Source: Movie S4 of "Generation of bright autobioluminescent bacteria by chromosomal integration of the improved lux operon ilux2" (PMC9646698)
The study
The author mutates the bacterial lux genes, which let cells make light without added substrate, inserts the resulting operon, ilux2, into the E. coli chromosome, and tests the strain for imaging bacteria in different samples.

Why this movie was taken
It is one of five long-term recordings on food samples (cucumber, raw potato, mashed potatoes, egg yolk, milk). Here a 6 cm dish of raw egg yolk was inoculated with E. coli Top10 carrying chromosomal ilux2 (5∙10^5 colony-forming units per the movie legend; the methods say around 5∙10^6 for the food samples) and covered with a lid. The only signal is bioluminescence, emitted by metabolically active bacteria; the yolk itself is not shown. False colour runs from black (low) through red to orange and yellow (high), on one scale for the whole series according to the matching figure. Single panel, room temperature, Amersham Imager AI 600 RGB, 5 s exposure, one image per hour for 48 h. The clock is printed; the first usable frame reads 06:00 hours, the last 48:00. Scale bar 1 cm.

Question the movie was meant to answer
How do the intensity and spatial distribution of bacterial light on egg yolk behave over two days?

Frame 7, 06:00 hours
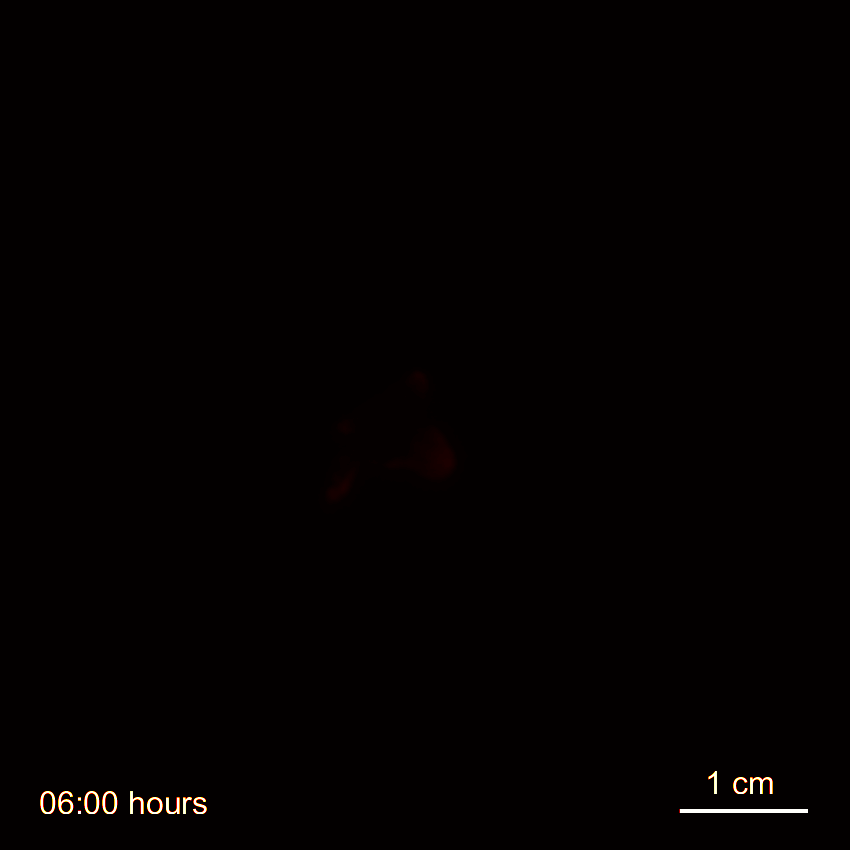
The system is a population of E. coli living in raw egg yolk, a viscous food rich in lipid and protein that lacks most of the antimicrobial defences of egg white. Each cell carries ilux2 in its chromosome, so the reporter is inherited at division. From other work on lux systems, LuxAB luciferase oxidises FMNH2 and a long-chain aldehyde with oxygen, emitting light, while LuxCDE remakes the aldehyde from fatty acid using ATP and NADPH. Light therefore reports cell number multiplied by metabolic activity and oxygen supply, not cell number alone. The experiment asks how far and how strongly this active population develops over two days at room temperature.

At 6 h, the bacteria are active but emit very little: their light is barely visible without brightening. Brightened earlier images show the same patches from about 2 h, gaining light every hour, so the population is already past its start-up. They occupy a few separate patches within an area about 1 cm across: a broad patch, which is strongest and sends a thin strand inward, a narrow strip that I will call the tail, and two small tips. The rest of the field shows no detectable emission. The irregular patches probably reflect where the inoculum settled or was drawn out in the yolk. The faint glow between them could come from sparse cells or from light scattered by the yolk. Dark areas may still hold cells below detection.

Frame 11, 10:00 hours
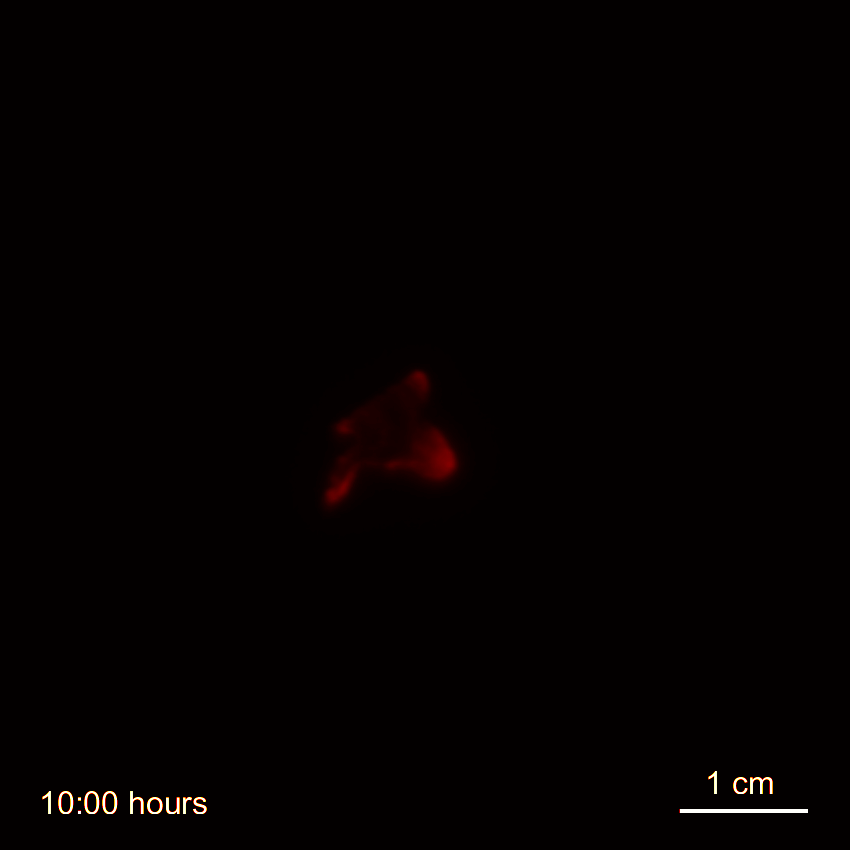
The bacteria are multiplying where they were deposited, and their combined light rises every hour from 6 to 10 h without a pause. All the original patches strengthen together, about five-fold on the display, while their outline stays almost fixed. The average doubling time of the light is about 1.7 hours, which division alone could explain: the related bacterium Salmonella doubles in under an hour in egg yolk at 22 °C (PMC4620034). Rising lux output per cell as cells leave lag phase could contribute, and light alone cannot separate the two.

The cells between the patches now emit too, as a faint, streaked sheet joined to the strong patches by thin strands. That texture favours sparse cells over scattered light alone, settling part of the earlier doubt; the smooth halo outside is probably scatter. Because the margins hardly advance, the viscous yolk probably keeps daughter cells near their parents, with little swimming or mixing.

The pace is already easing in the patches, from over half as much light again per hour at first to about 40 per cent in the last hour. The end of a start-up rise in light per cell, or early crowding, could explain that.

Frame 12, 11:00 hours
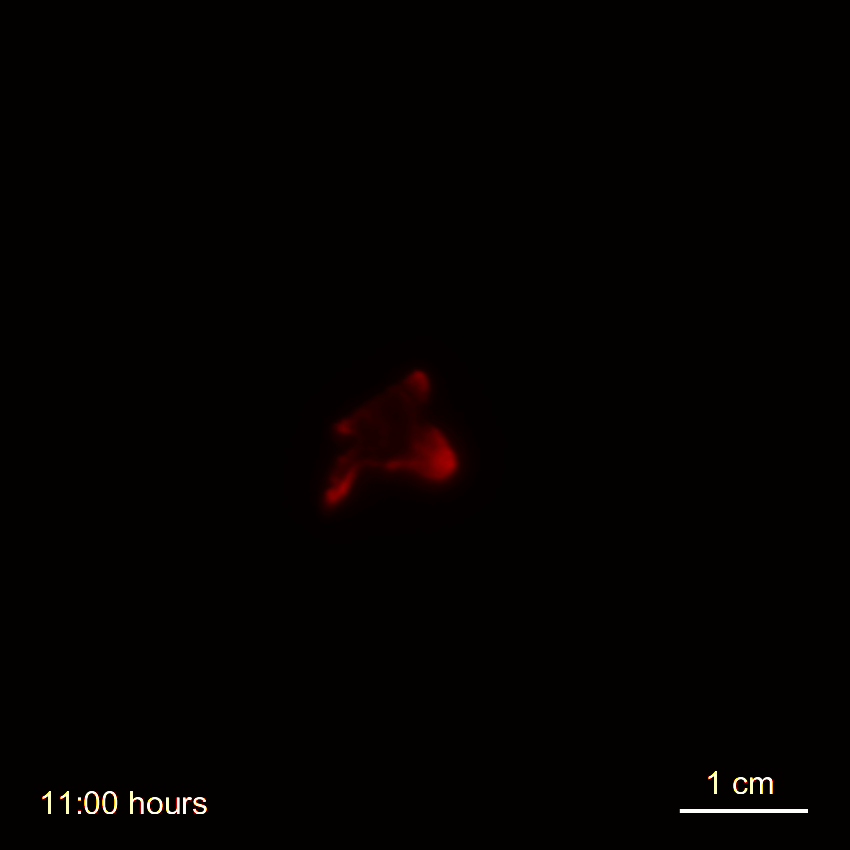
The bacteria keep multiplying in place, and every patch gains roughly another third in light within this hour on the display. That is a doubling time of about two and a half hours, so growth, light per cell or both are slowing steadily from the faster pace of the first hours.

The slowing is shared. The densest patches brighten by similar proportions, and the sparse cells between them gain about as much, although their low signal makes that estimate rough. The broad patch's rounded outer end, where crowding should first deplete oxygen or nutrients, remains the strongest emitter and shows no dimming core, so luciferase there is probably not yet badly starved of oxygen. A shared easing fits cells finishing their adaptation to yolk better than a shortage confined to the densest patch, but one hour cannot decide.

The outline and the fine strands hold their positions, which supports the idea that daughter cells stay near their parents. The slightly wider soft halo follows the stronger emission and is more likely scattered light than bacteria advancing into fresh yolk.

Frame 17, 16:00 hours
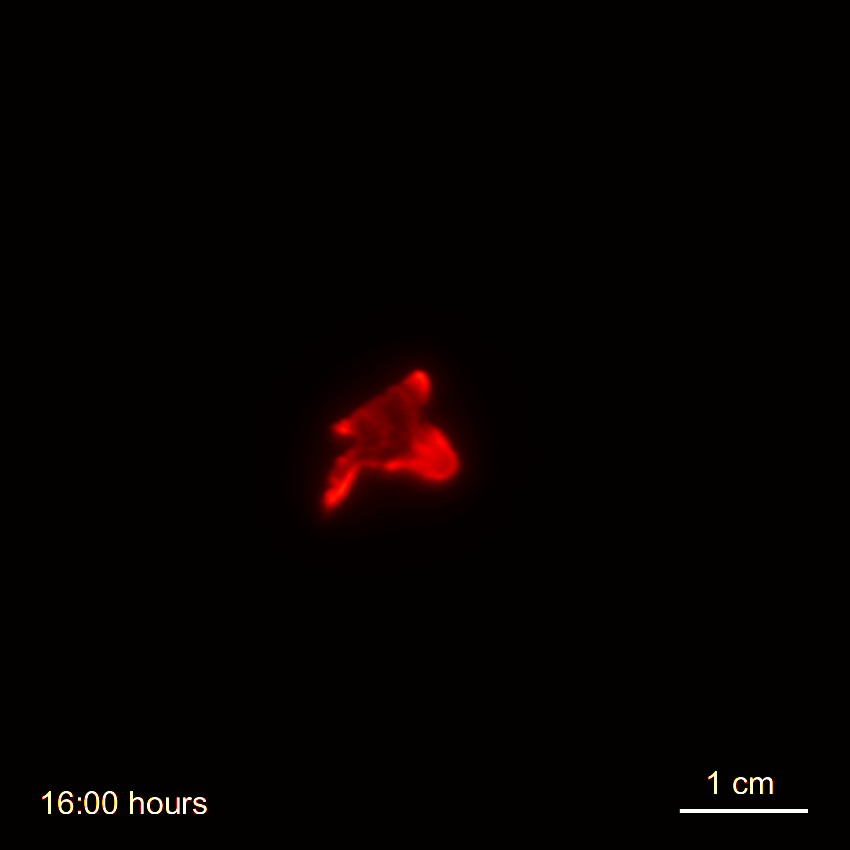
The population now grows at different speeds in different places: total light still rises each hour, about three-fold in all, but the dense patches gain far less than the roughly four-fold that their pace at 11 h would have given. On the display, the broad patch about doubles over five hours, and its rounded outer end gains only a quarter, while the tail and tips gain two- to three-fold. The sparse cells between the patches brighten almost four-fold and resolve into a mesh of strands. Sparse cells are probably still dividing while crowded ones slow down.

The broad patch, until now the strongest emitter, develops a brighter rim around a dimmer interior from about 13 h, and the tail and small tips overtake it. The interior is not losing light yet; it levels off at about 15 h while its rim keeps rising. Crowded cells probably consume oxygen faster than it diffuses in, leaving luciferase short of substrate, while cells at edges and in thin strands are better supplied. Nutrient depletion or acidification could also contribute; the dimmer core need not mean fewer or dead cells.

The outline remains nearly fixed, so growth still fills in the original deposit rather than invading fresh yolk.

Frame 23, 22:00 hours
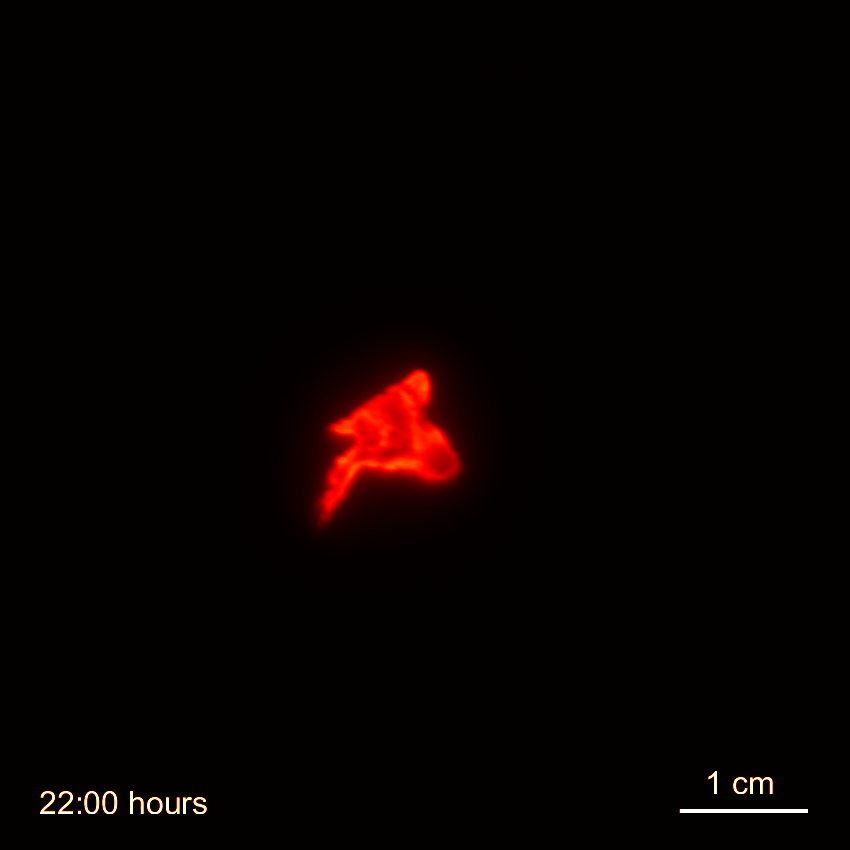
The sparse cells between the patches now drive most of the population's rise in light, while the crowded cells have nearly stopped adding to it. Over six hours the mesh strengthens every hour, more than two-fold on the display, until it rivals the patches. The first-settled patches gain little. This supports the earlier view that sparse cells keep dividing after crowded ones slow, so local density, rather than time alone, probably sets when the slowdown begins.

In the broad patch, the rounded outer end becomes a sharper dim core inside a brighter rim, its light flat or slightly falling while its surroundings brighten. Oxygen shortage fits best, though nutrient loss or acid could produce the same pattern.

The narrow tail stops brightening at its outer part, and its faint tip lengthens by about a millimetre. Slow yolk flow, pushing by growing cells or newly detectable sparse cells could explain this; elsewhere the population's outline barely moves.

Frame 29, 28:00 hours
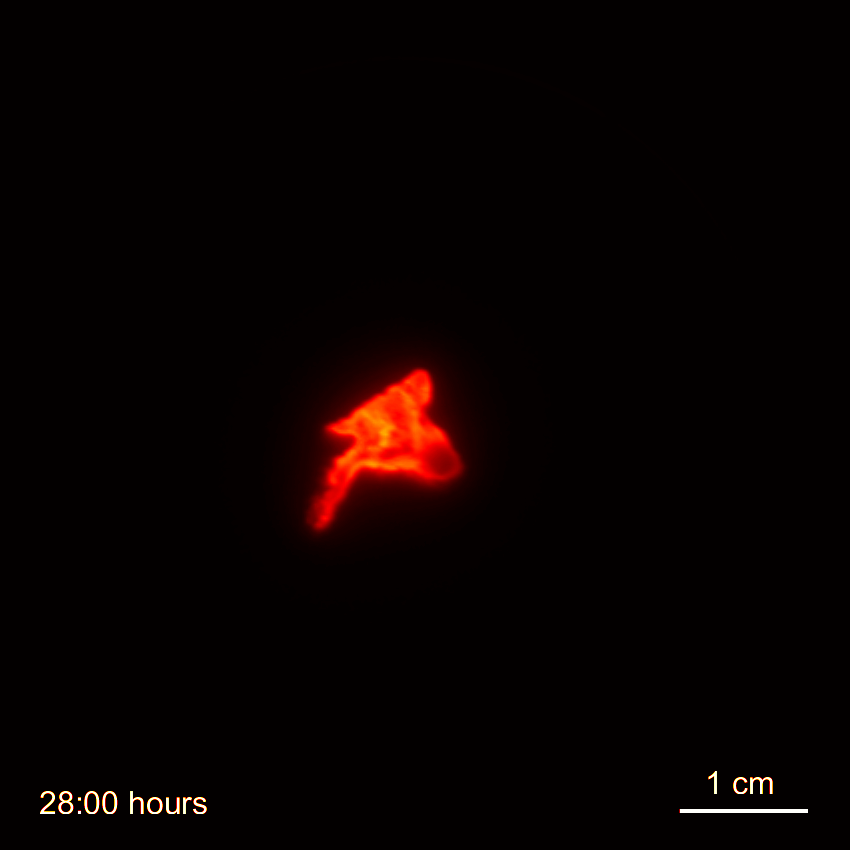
The population's light creeps upward, by under a fifth in six hours, and two groups of cells supply most of the gain: the once-sparse cells between the patches and those at the tail's far end. The mesh becomes the strongest emitter, especially in a central knot that outshines anything at 22 h. Its gain is well below the previous two-fold rise, and total light almost stands still at 25 to 26 h, then picks up slightly by 28 h. The pause fits a brief shortage or a change of nutrient better than a final stop, but light alone does not show which.

In the broad patch, the core darkens further and its rim, earlier brighter, now fades too, and the upper tip and the older part of the tail also lose about a tenth. So every early, dense deposit except the left tip is losing activity. Oxygen shortage in the core still fits, but the wider fading suggests that demand has grown there as well, or that nutrient loss, acid or entry into stationary phase contributes. Light cannot separate these, or show whether cells are dying.

The tail's faint tip fills in more than two-fold, becomes blunter and extends by about another millimetre; the left tip also creeps outward by about half a millimetre. Division of cells already there could explain much of this, though slow flow or pushing remains possible. The remaining outline stays almost fixed.

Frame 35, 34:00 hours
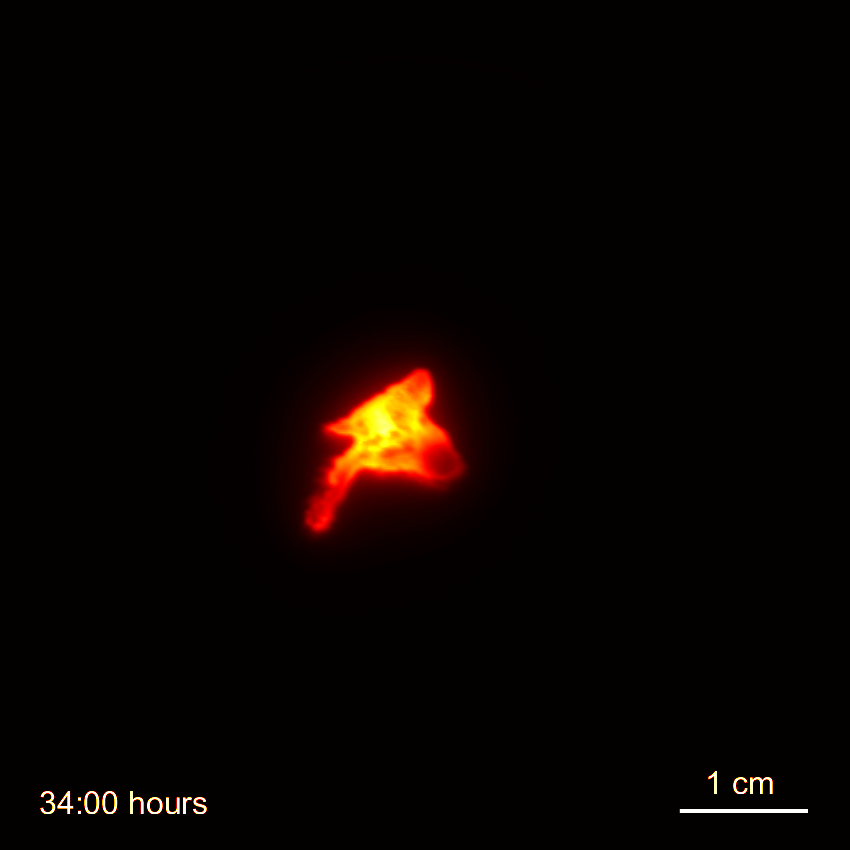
The cells of the central mesh enter a renewed rise in light, confirming that the pause around 26 h was not a final stop. Their output climbs every hour from 28 to 34 h and gains about half at the centre on the display, partly filling the mesh. Division into the gaps probably contributes, but more light per cell could too, through a switch to other yolk nutrients or oxygen freed as neighbours respire less.

The broad patch hardly takes part. Its core stops dimming at about 32 h and stays flat, its rim barely changes, and its inner part next to the mesh gains about a tenth; the dim zone looks larger mainly because its surroundings brighten. The older part of the tail is flat too, while its base and far end brighten. A change affecting the whole dish equally, such as warming, would not by itself produce such differences. The brightest cells now lie far from the lateral margin, so distance from that edge cannot alone set oxygen supply; depth below the air surface and local density probably matter more.

The outline hardly changes, apart from a faint fringe beside the broad patch, which could be displaced or newly detectable cells, and about another third of a millimetre at the tail tip.

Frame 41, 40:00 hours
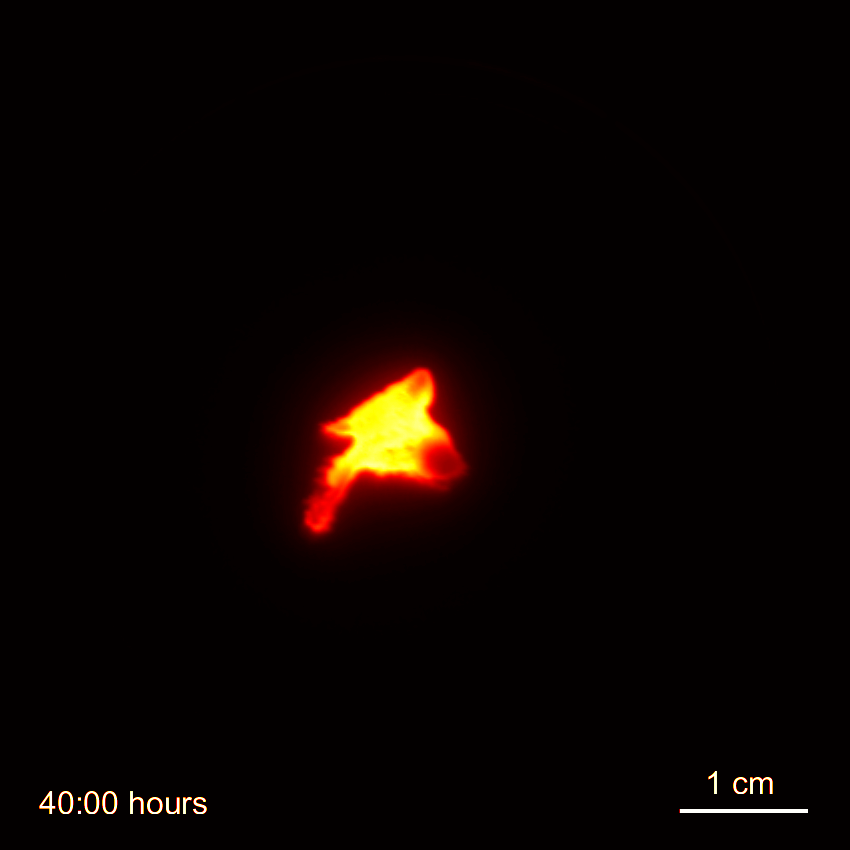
The renewed rise in the central mesh reaches its peak, and activity then evens out across the middle of the population. The central cells brighten until 36 to 37 h, then fade by about 15 per cent by 40 h, while the dimmer cells between them and the broad patch keep rising. The gaps largely fill, leaving a nearly uniform sheet. These opposite changes balance, so total light levels off at its maximum at 39 to 40 h. Regional differences in starting density, oxygen or nutrients probably stagger the peaks. The central decline could mean falling oxygen, nutrient exhaustion or less luciferase activity per cell; it does not show death.

The early dense deposits share this late rise only weakly. The broad patch's core and rim and the interior of the upper tip gain 10 to 15 per cent and stay dim beside the sheet, and for the core some of that gain may be light scattered from its bright neighbours. The left tip gains slightly more and is not dim, so early dense growth does not by itself lead to lasting low activity. The tail brightens mainly near its base.

The faint fringe beside the broad patch becomes a clearer strand, but the population still barely expands, so viscous yolk probably continues to confine it.

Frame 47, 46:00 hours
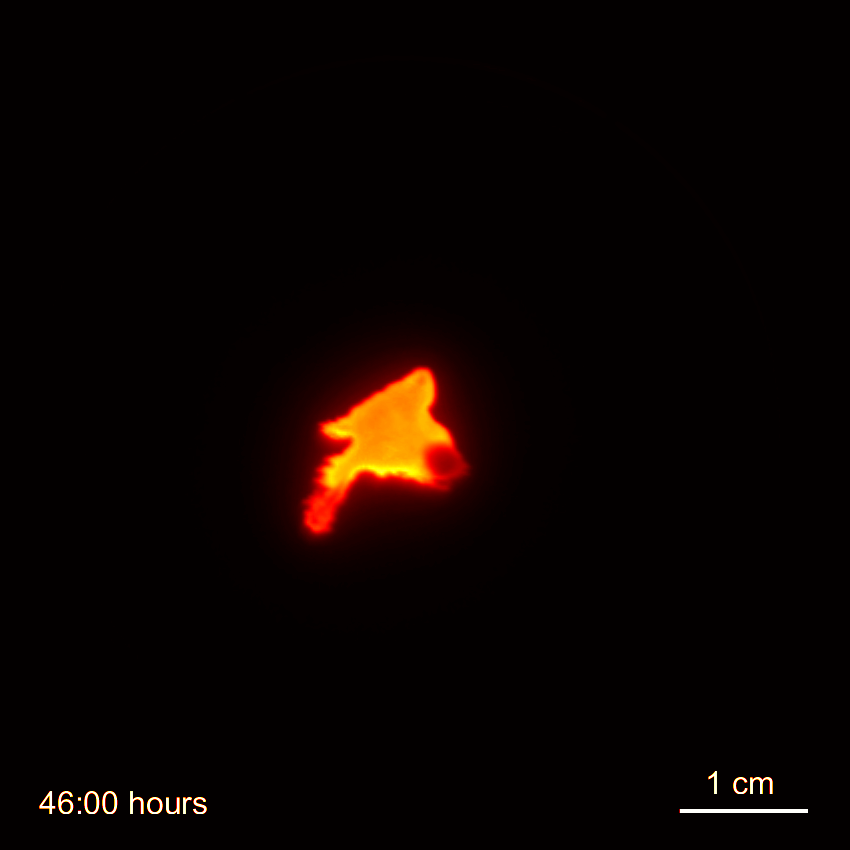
The centre of the population declines while its edges keep gaining. The once-sparse cells of the central sheet lose light each hour from 40 to 46 h, fastest early on and by about a quarter in all. Total light falls by only about 4 per cent, because the tail, the tips and the outermost margins brighten over the same hours. The fade deepens first in the middle and upper sheet, while cells along the lower margin fade less, and those in the margin above the broad patch and at the base of the tail end brighter than they began. This repeats, more mildly, the rim-and-core pattern of the broad patch, consistent with margin cells getting more oxygen or nutrients, or shedding more acid into fresh yolk. Later-peaking, sparser edge cells could look the same.

The broad patch's core stays darkest and unchanged, and stands out more sharply as its rim and inner side brighten. The upper tip's interior brightens by about a fifth until it nearly matches the sheet, so its cells probably regained oxygen or adapted to other nutrients.

The tail gains light along its length, and the margins creep outward by a few tenths of a millimetre at most. The central fading therefore reflects altered activity or cell survival, which light cannot separate, rather than dispersal.

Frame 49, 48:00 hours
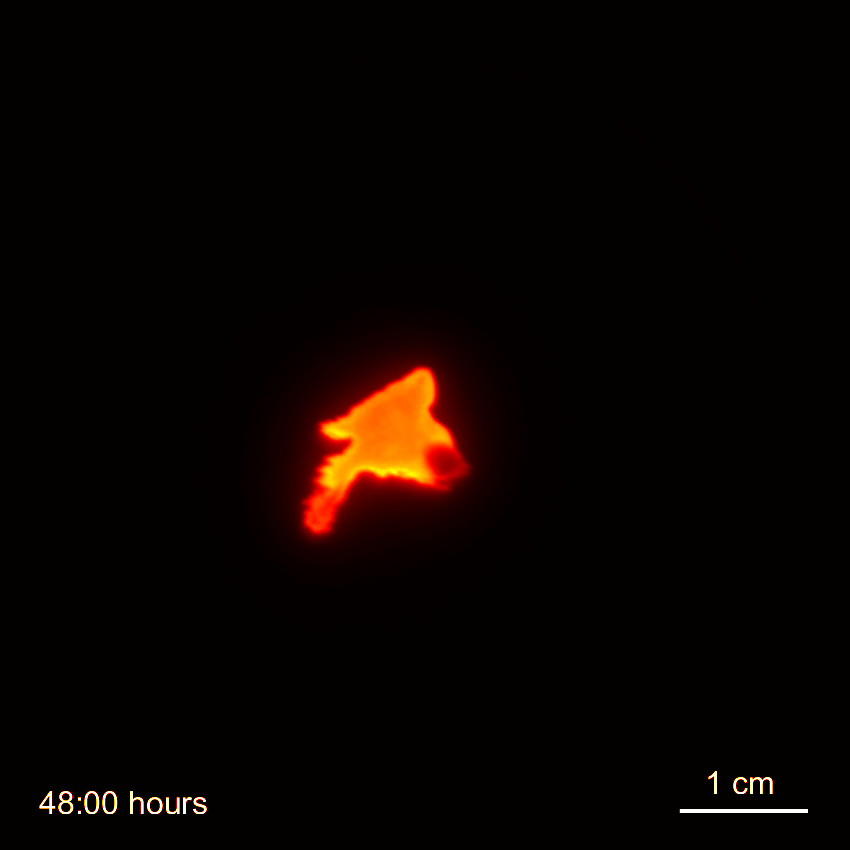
The population ends the recording in a slow, uneven decline, still strongly active: total light is about 95 per cent of its maximum. The once-sparse cells of the central sheet lose a little more light each hour, most clearly in the middle and upper part. The brightest cells just inside the lower margin and at the tail base remain above the sheet but fade too, while the thin outermost strip beyond them still gains. A gradient from interior to edge therefore persists, favouring a local limit on oxygen, nutrients or acid removal, although later-peaking edge cells remain possible. The fading inside the margin suggests the limit is reaching better-supplied cells, or that they are entering stationary phase.

The tail's outer cells do not join this decline; they brighten by another 5 to 8 per cent, so regions still run on different schedules. The broad patch's core stays dim and flat.

Over two days, growth and activity remain almost entirely within the original deposit, with clear extensions only at the tail, by about 2.7 mm since 11 h, and by about a millimetre at the left tip and the broad patch's outer end. Continued light shows that many cells still supply luciferase with reduced flavin, aldehyde and oxygen; it cannot show how many have stopped dividing or died.

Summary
E. coli carrying chromosomal ilux2 grew where they were deposited in the yolk. Their luciferase needs reduced flavin, aldehyde and oxygen, so light reports cell number multiplied by activity. Patches were faintly detectable from about 2 h and brightened together to 11 h, while the doubling time of their light lengthened from about 1.5 to 2.5 hours; changing light per cell could contribute. From about 13 h the broad, densest patch developed a dim core inside a brighter rim, probably because respiration outran oxygen supply. The sparser cells between the patches kept brightening and dominated the gain by 22 h. The rise nearly paused at about 26 h, resumed from 27 to 28 h, and peaked centrally at 36 to 37 h. By 40 h these cells formed a nearly even, bright sheet. The sheet then lost about 30 per cent by 48 h while the tail, tips and outermost edges gained. The broad patch's core stayed dim. Viscous yolk probably kept daughter cells near their parents; in the same study's thinner milk, bacterial light filled the dish within hours.

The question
Total light rises about 100-fold on the display from 6 h to a maximum at 39 to 40 h, then falls only about 5 per cent by 48 h. The active area remains close to the original deposit, with a tail about 2.7 mm longer than at 11 h, about a millimetre gained at two other ends and small marginal fringes; most of the dish stays dark. Within it, activity moves from the dense patches (11 h) to the sparse mesh (28 h), fills the middle (40 h), then becomes relatively stronger towards the edges (48 h). The movie answers clearly for the overall course and location, but intensity is only relative, read from the display scale in one dish. It does not give cell numbers, and dark yolk may hold undetected bacteria.

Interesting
First, the earliest, brightest patch became the dimmest region. Its core lost about a third of its light by 32 h, regained part of that by 40 h, perhaps only as scattered light, and then stayed flat. Oxygen shortage is likely (moderate confidence); acid, nutrient loss or death could contribute. Oxygen microsensors, pH probes, local plating and re-aeration would separate these. The study's mashed-potato dish also ends its bright phase with a bright rim around a dimmer interior, so the pattern is not special to yolk.

Second, the central cells rose again after the pause at about 26 h while the broad patch hardly responded. The rise is clear, its cause uncertain: a switch to other yolk nutrients, renewed division, or more oxygen or aldehyde per cell. Sampling for viable counts, metabolites and lux transcripts, with added aldehyde, could distinguish them. The light then held near its maximum to 48 h, whereas in mashed potatoes, with the same inoculum and exposure, it peaked near 26 h and had almost gone by 48 h.

Third, the tail lengthened mainly between 16 and 28 h and its side became toothed, as did the sheet's lower margin by 48 h, while most other margins moved by a few tenths of a millimetre. Growth pressure, slow yolk flow or yolk structure could shape these fringes (low confidence); newly detectable sparse cells could mimic advance. Tracer beads, close-up microscopy and non-motile or growth-arrested controls would test this.

